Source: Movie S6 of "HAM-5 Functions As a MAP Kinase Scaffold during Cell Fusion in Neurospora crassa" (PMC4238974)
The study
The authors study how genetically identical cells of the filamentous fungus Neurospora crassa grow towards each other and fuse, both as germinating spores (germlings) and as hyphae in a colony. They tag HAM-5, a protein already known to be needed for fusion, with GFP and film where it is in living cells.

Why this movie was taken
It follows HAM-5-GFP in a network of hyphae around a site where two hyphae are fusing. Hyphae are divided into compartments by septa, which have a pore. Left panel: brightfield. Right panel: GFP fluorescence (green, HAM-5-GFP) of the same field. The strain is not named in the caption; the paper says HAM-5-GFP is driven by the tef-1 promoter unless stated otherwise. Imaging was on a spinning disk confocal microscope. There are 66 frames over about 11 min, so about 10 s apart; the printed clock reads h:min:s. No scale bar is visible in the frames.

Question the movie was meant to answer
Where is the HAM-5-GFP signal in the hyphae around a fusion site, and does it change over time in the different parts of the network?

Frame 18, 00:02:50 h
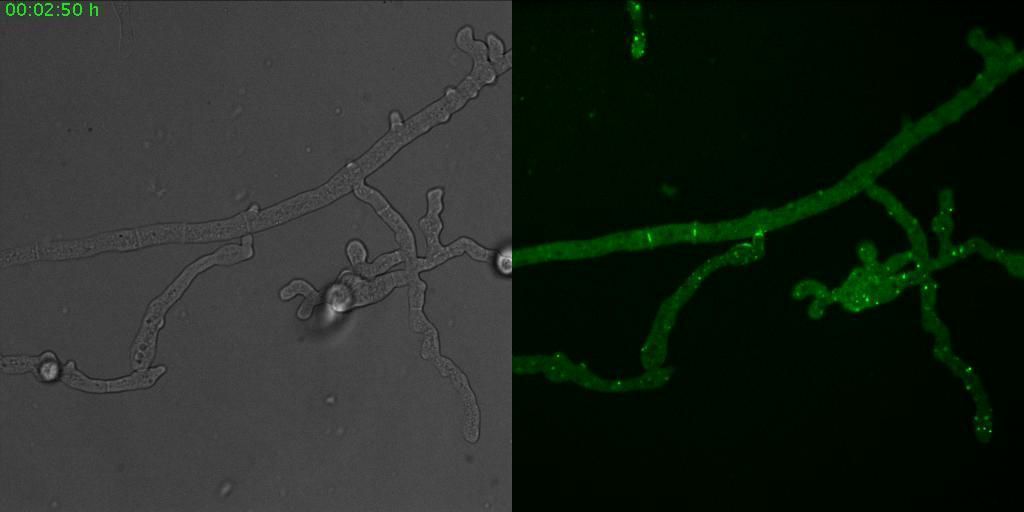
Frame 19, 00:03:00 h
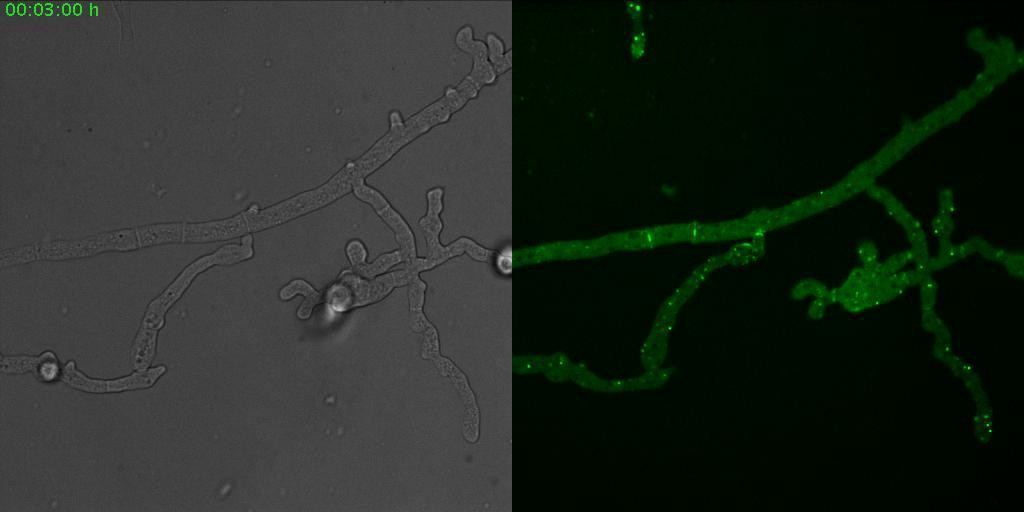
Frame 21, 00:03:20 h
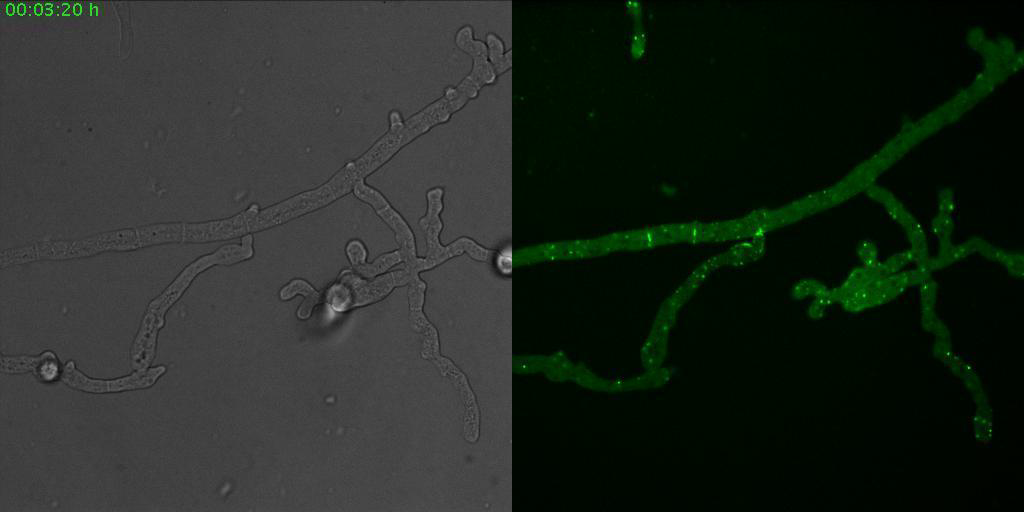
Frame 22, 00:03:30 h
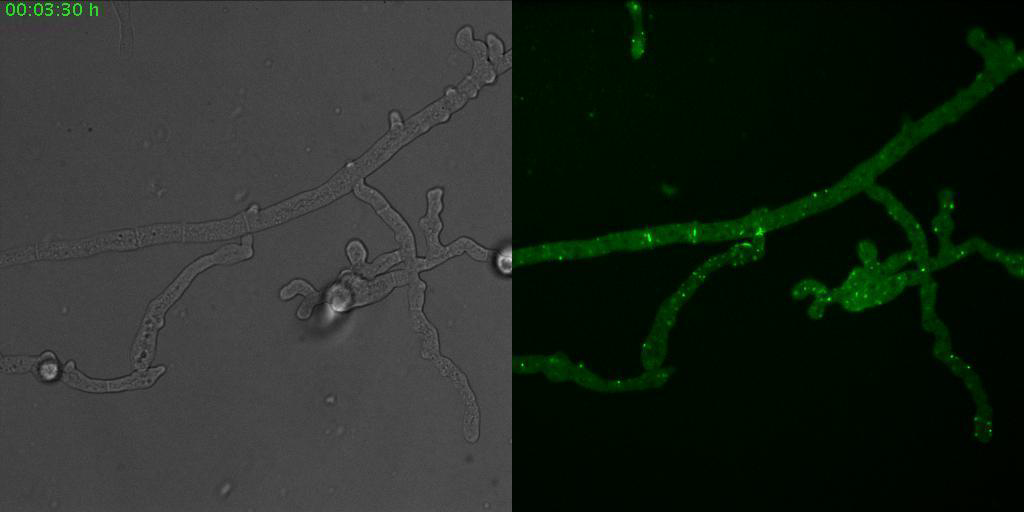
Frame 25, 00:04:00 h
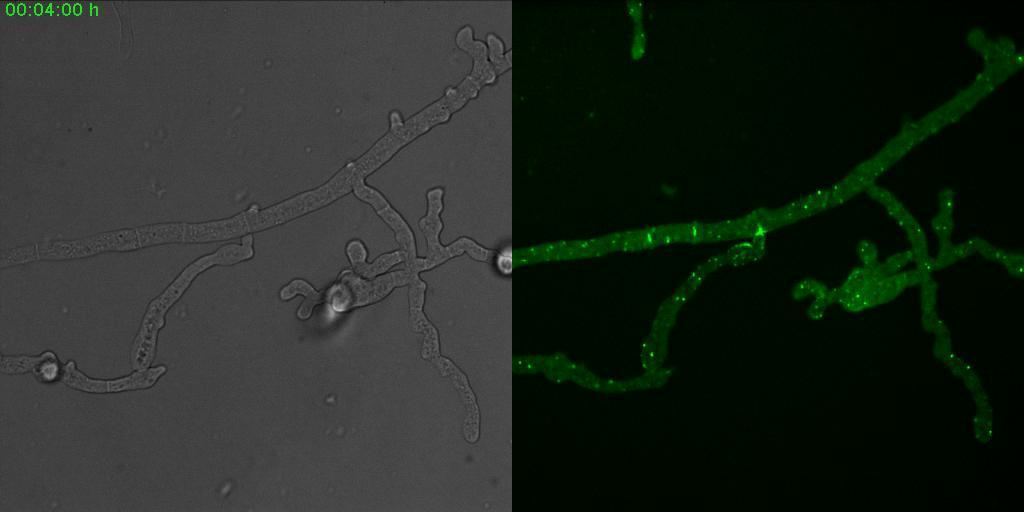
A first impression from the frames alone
The two fusion partners assemble and disperse HAM-5 in step rather than alternating. Seen: the rising hypha and the trunk beyond the bridge are both rich in puncta around 4:10, clear together from about 6:10-7:10, are both poor around 8:00, and regain puncta together from about 9:40. At 3:00 the rising hypha briefly leads. Established: in approaching germlings, MAK-2 pathway proteins alternate between the facing tips. Inference: after contact, or after a pore opens, the partners may become synchronised. Pore state is not visible here.

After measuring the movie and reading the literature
Fused fungal hyphae cycle a scaffold protein together
Around one junction between two fungal hyphae, the scaffold protein HAM-5 gathers into dots and disperses in both partners in roughly the same cycle, a behaviour that the source paper itself reports and plots.

What could not be tested comes first. Movie S6 has no frames before contact, no mixing marker and no visible pore, and holds one full cycle at one junction. It therefore cannot show on its own that joining caused the partners to share a rhythm.

What is seen is simpler. Before Neurospora hyphae fuse, the MAK-2 scaffold HAM-5 gathers in one partner while dispersed in the other. Here, the rising hypha and the trunk near the bridge are both rich in HAM-5 dots at 4-5 min, both clear, both are poor at 8 min, and both begin to regain dots at the end. The timing is looser than 'in step': the riser clears at 5.3-5.7 min, the trunk at 6.2-6.7 min, and far right trunk hardly matches the upper riser at zero lag (r 0.08). A focus jump at frame 18 rules out use of the earlier frames.

Several measurements count against reading much into this movie. A small hypha with no visible connection correlates with the upper riser (0.62) more than the near right trunk does (0.52). Circular shifts of the same traces reach higher r than the real alignment. Spot counts do not show the match, and absolute spot signal in the upper riser is nearly flat.

Movie S5 supplies the test, in one fusion event. The homing hypha and four trunk regions are opposed before fusion (r -0.50 to -0.75) and together afterwards (0.71 to 0.93). After fusion no circular shift equalled the true alignment in 4 of 4 regions; before fusion only 1 of 4 passed as strictly. Four of four homing peaks are matched within half a minute in both left regions, three of four in the near right, one of four in the far right. Absolute signal gives a weaker match in the far right (0.39). An unconnected control in S5 could not be measured.

So the reader's inference that partners synchronise after joining is supported in one event, while its cause, shared cytoplasm or otherwise, is untested here.

It is not new. The paper states that merger completely coordinated the two hyphae, plots it in Fig. 7C, shows it in Fig. S6B, and plots this field in Fig. S7, with riser and trunk in one group. EOP-1 makes the same switch in germlings.

A phase wave spreading from the bridge remains possible but poorly supported. Plots 1 and 10 of Fig. S7D look identical, which concerns the excluded compartments only.

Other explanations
1. Chance overlap of two independent cycles of 7-8 min: not excluded in S6 by itself (a check null; unconnected top hypha r 0.62). Against: sign change in S5 and 4 of 4 matched peaks. About 9%.
2. Synchrony by contact or a diffusible cue, with no pore: fits S6 equally well. Against: in S5 alternation persists until about the merger time that the paper gives. About 4%.
3. Focus or field-wide imaging artefact: for, the refocus at frame 18 starts the riser's apparent 'on' phase and the top hypha shares part of the fall. Against, cluster and compartments 9, 10 peak at other times in the same frames. About 2%.
4. Flow carrying existing puncta between partners: puncta drift along the trunk, so flow may shape the lags, but dispersal into diffuse signal in several compartments is not explained by flow. A contributor rather than a full alternative.

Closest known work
Nearest: PMC4238974 (source, opened in passages and figures): same field and same result; nothing of the main claim is left as new, only the lags between compartments are undiscussed in passages read.
PMC13075794 (opened in passages): GFP-EOP-1 in germlings goes 'from an anti-phase dynamic before fusion to synchronous behavior after cell merger' (n = 9 for post-fusion in its figure legend); different protein and stage.
PMC4239118 (opened in passages): HAM-5 oscillates at communicating hyphal tips and septa; passages read do not give post-fusion phase.
PMC10522335 (opened in passages): Arthrobotrys hyphae entrain from single-cell cycles into antiphase before fusion; passages read do not cover after fusion.

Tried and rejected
Spot counts per 1000 px: noisy and did not show the riser-right trunk match. Distance-binned half-times for an outward wave: scattered. Frames 1-17: other focal plane, not usable. First S5 left-trunk masks held too many background pixels and gave r of about -0.1 after fusion; masks tightened, r 0.84-0.86 with normalised signal. S5 absolute signal gave lower values after fusion, 0.71-0.82 for three regions and 0.39 for the dim far right, and did not show the homing peak near 54 min. S5 control hyphae: no pixels passed the mask. Pore opening in S6 brightfield: none resolved.

